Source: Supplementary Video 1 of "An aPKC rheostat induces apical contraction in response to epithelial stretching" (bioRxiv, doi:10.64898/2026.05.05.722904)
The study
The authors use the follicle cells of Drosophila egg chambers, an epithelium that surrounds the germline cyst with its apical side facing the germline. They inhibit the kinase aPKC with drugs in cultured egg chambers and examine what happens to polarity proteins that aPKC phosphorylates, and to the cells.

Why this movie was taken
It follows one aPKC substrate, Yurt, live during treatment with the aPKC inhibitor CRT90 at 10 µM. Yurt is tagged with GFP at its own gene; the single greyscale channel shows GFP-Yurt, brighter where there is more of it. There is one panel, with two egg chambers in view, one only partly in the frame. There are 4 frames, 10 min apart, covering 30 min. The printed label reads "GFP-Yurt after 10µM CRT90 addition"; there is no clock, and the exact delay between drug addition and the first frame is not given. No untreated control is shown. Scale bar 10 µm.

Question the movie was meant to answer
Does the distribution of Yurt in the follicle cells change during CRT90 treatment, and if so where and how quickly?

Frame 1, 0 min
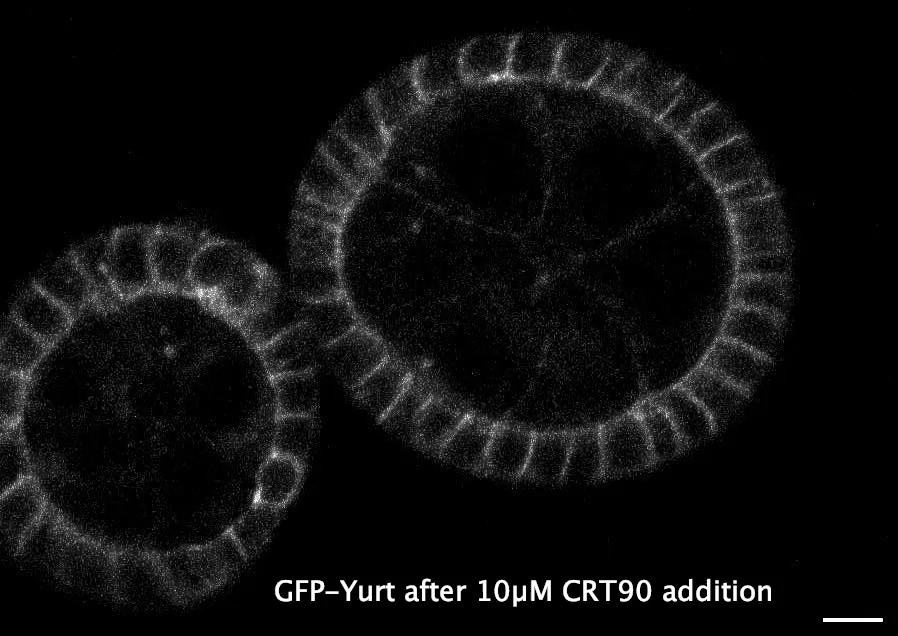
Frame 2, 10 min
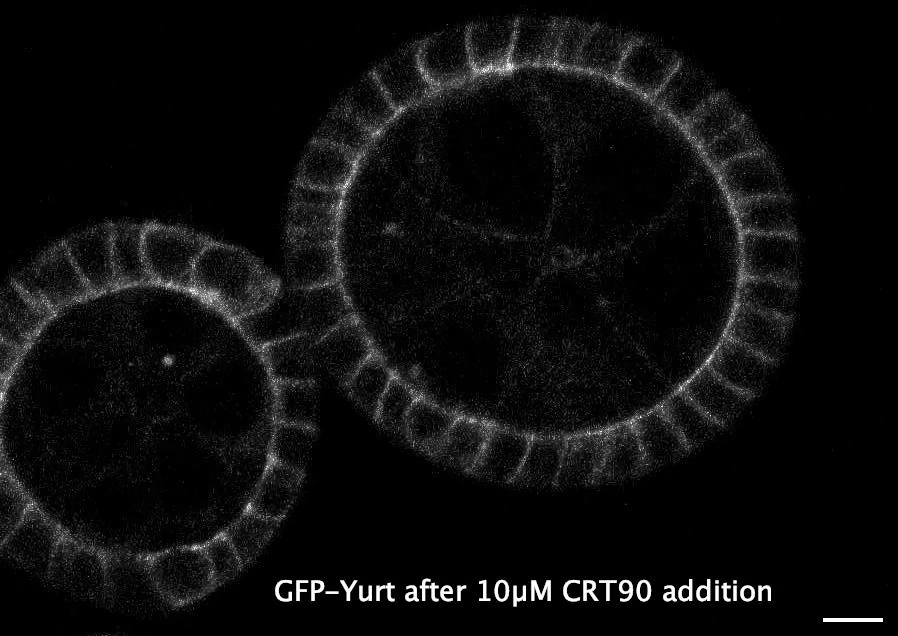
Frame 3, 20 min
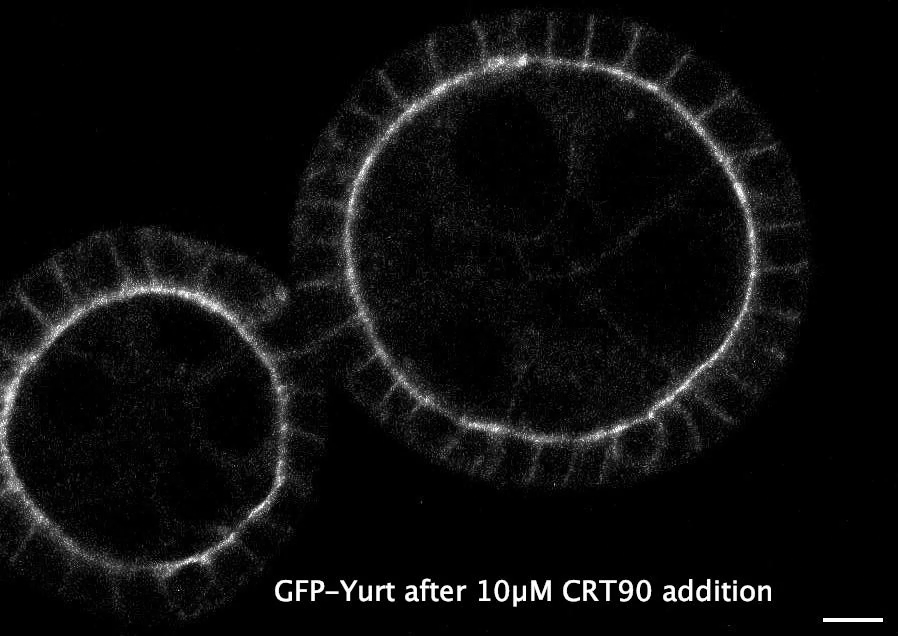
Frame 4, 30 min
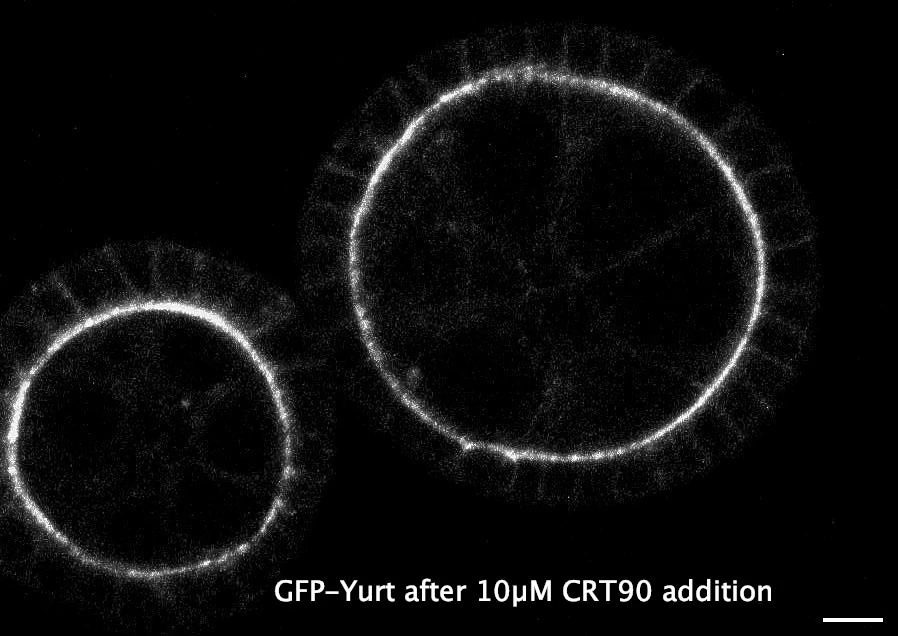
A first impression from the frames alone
Apical capture of Yurt drains the lateral and cytoplasmic pools, so most lateral Yurt is mobile. Seen: over 30 min the germline-facing line goes from about lateral brightness to several times brighter, while lateral membranes and cytoplasm fade to a faint remnant, with total follicle-cell signal roughly constant (earlier notes). Inference: aPKC activity does more than keep Yurt off the apical membrane. It also sustains the lateral pool, by keeping the apical sink closed. A membrane protein often placed with lateral complexes would then be distributed by competition for a shared, exchanging pool. The missing untreated control and unknown drug delay limit attribution to aPKC.

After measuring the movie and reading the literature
Apical Yurt gain empties the cell's other Yurt
In both egg chambers of one movie, inhibiting the kinase aPKC made fluorescent Yurt build up on the germline-facing side of follicle cells while their side membranes and cytoplasm lost about 60-70% of their signal, which suggests, but does not show, that the same Yurt moved.

The decisive tests are missing: nobody followed marked lateral Yurt, no vehicle movie exists, and washout was not tried. What follows concerns pool sizes in two egg chambers of one movie.

Follicle cells normally hold Yurt along their sides, because aPKC keeps it off the apical membrane. The first reader noticed that when aPKC is inhibited, the rest of the cell also empties. In 2 of 2 chambers the pixels agree. The apical share of the signal rises from 0.28 to 0.70 and from 0.27 to 0.61 in 30 min, while mean lateral-plus-cytoplasmic brightness falls about 70% and 60%. The apical line itself only doubles; most of the changed ratio is lateral loss. Germline fades 13-27%, too little to explain this.

Evidence that the same Yurt moved is weaker. Germline-corrected total is flat in the large chamber but rises about 36% in the small one. Sides and cytoplasm fade in proportion, and equally at all depths, in the large chamber only; in the small one the cytoplasm fades first and the deepest band keeps most signal. In the large chamber's first 10 min, apical gain covers under half of the loss. Sectors with more apical signal are not laterally dimmer. At 2 µM the share rises from 0.35 to 0.48 without absolute apical gain. One compression movie shows a modest shift, another none.

The best support for a sink is in the paper. In Fig. 5F', crb mutant cells given the drug lack the bright apical line and keep lateral and cytoplasmic Yurt, while a long non-mutant strip is apically bright and laterally dim. This suggests the drug alone does not strip lateral Yurt. It is one image judged by eye, and some non-mutant cells keep lateral signal. Analogue-sensitive clones with internal controls make aPKC the likely target for the apical gain (Fig. 2F).

Apical relocalisation is the authors' own result; they describe 'complete relocalisation' from lateral to apical under compression and plot a ratio for aPKC inhibition. The nearest earlier paper, Biehler et al. 2021 (PMC8282337), showed inhibitor-induced, Crumbs-dependent apical Yurt in fixed follicle cells. What remains is the measured depletion of the other pools and the reading of crb cells as evidence for a drain.

So the observation is confirmed and the interpretation partly supported. Redistribution is about 75% likely; 'most lateral Yurt is mobile' is inference, and 'aPKC sustains the lateral pool' holds at best indirectly, by keeping Yurt off Crumbs. The value is modest.

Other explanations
1. Lateral loss (degradation, or drug-induced release) plus separate apical supply. For: only pool sizes are seen; early loss exceeds apical gain; 2 µM shows loss without gain. Against: flat germline-corrected total in the large chamber, 30 min is short for matched turnover (inference), crb cells keep lateral Yurt in drug by eye. About 15%.

2. Bleaching, focus drift or display scaling. For: germline fades 13-27%, the apical peak sharpens, the large perimeter grows 9%. Against: 60-70% lateral loss beside a doubled apical line in the same frames. It distorts the budget; under 5% as main cause.

3. Apical constriction concentrating an unchanged apical pool. For: the paper reports constriction. Against: this would not empty sides and cytoplasm, and the measured apical contour lengthened (915 to 995 px). A contributor at most.

4. Diffusion along the membrane past the junction (a different route for the same drain). Against: no depth gradient in the large chamber. For: in the small chamber the deepest band kept most signal (52% against 33-39%), as a slow apical-first front would give, and 10 min spacing would miss a fast one. About 25% as the dominant route.

5. Off-target or culture effect. Against: in fixed clones 1NA-PP1 raises the Yurt apical/lateral ratio to about 5 in aPKCas4 cells while heterozygous neighbours stay near 1 (Fig. 2F). Under 5% for the apical gain; lateral depletion is not separately plotted.

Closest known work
Nearest, opened: PMC8282337 (Biehler et al. 2021, eLife). Same: follicle cells given the aPKC inhibitor CRT-006-68-54 (2 h, fixed), or with aPKC knocked down, accumulate apical Yurt; this fails in crb null or Crb-Y10A cells. Differs: no live time course and no lateral or cytoplasmic budget in the passages read. It also shows that ectopic aPKC-CAAX with Par6 lowers lateral Yurt (their Fig. 7A,B), the opposite route to losing it. Left as new: the size and time course of lateral and cytoplasmic depletion in 2 chambers, and reading Fig. 5F' as evidence for a Crumbs-dependent drain.

Abstracts only, not opened: PMC6361133 (Hannaford 2019, analogue-sensitive aPKC); PMC2885938 (Bazooka excluded apically by aPKC and Crumbs); PMC4291145 (Lgl leaves the cortex for the cytoplasm at mitosis). Gamblin 2014 and 2018 are cited in PMC8282337 and were not opened.

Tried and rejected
- First quantification crashed on off-frame pixels, redone in a check.
- Contour-fixed bands shifted about 4 px between early and late frames; re-centred bands gave the same trend.
- Local competition (more apical, less lateral by 10-degree sector): correlation was positive in all 8 chamber-frames (Spearman 0.33-0.83), perhaps because brightness varies round the section. It counts against local competition.
- Proportional and depth-uniform fading: held in the large chamber, not the small one. General claim dropped.
- Conservation at 2 µM failed: total -26%, no absolute apical gain.
- Compression S8: no shift.
- Fig. 5F' judged by eye; pixels not available to the script.
- Searches returned no Yurt FRAP or pool budget, in open titles and abstracts only.

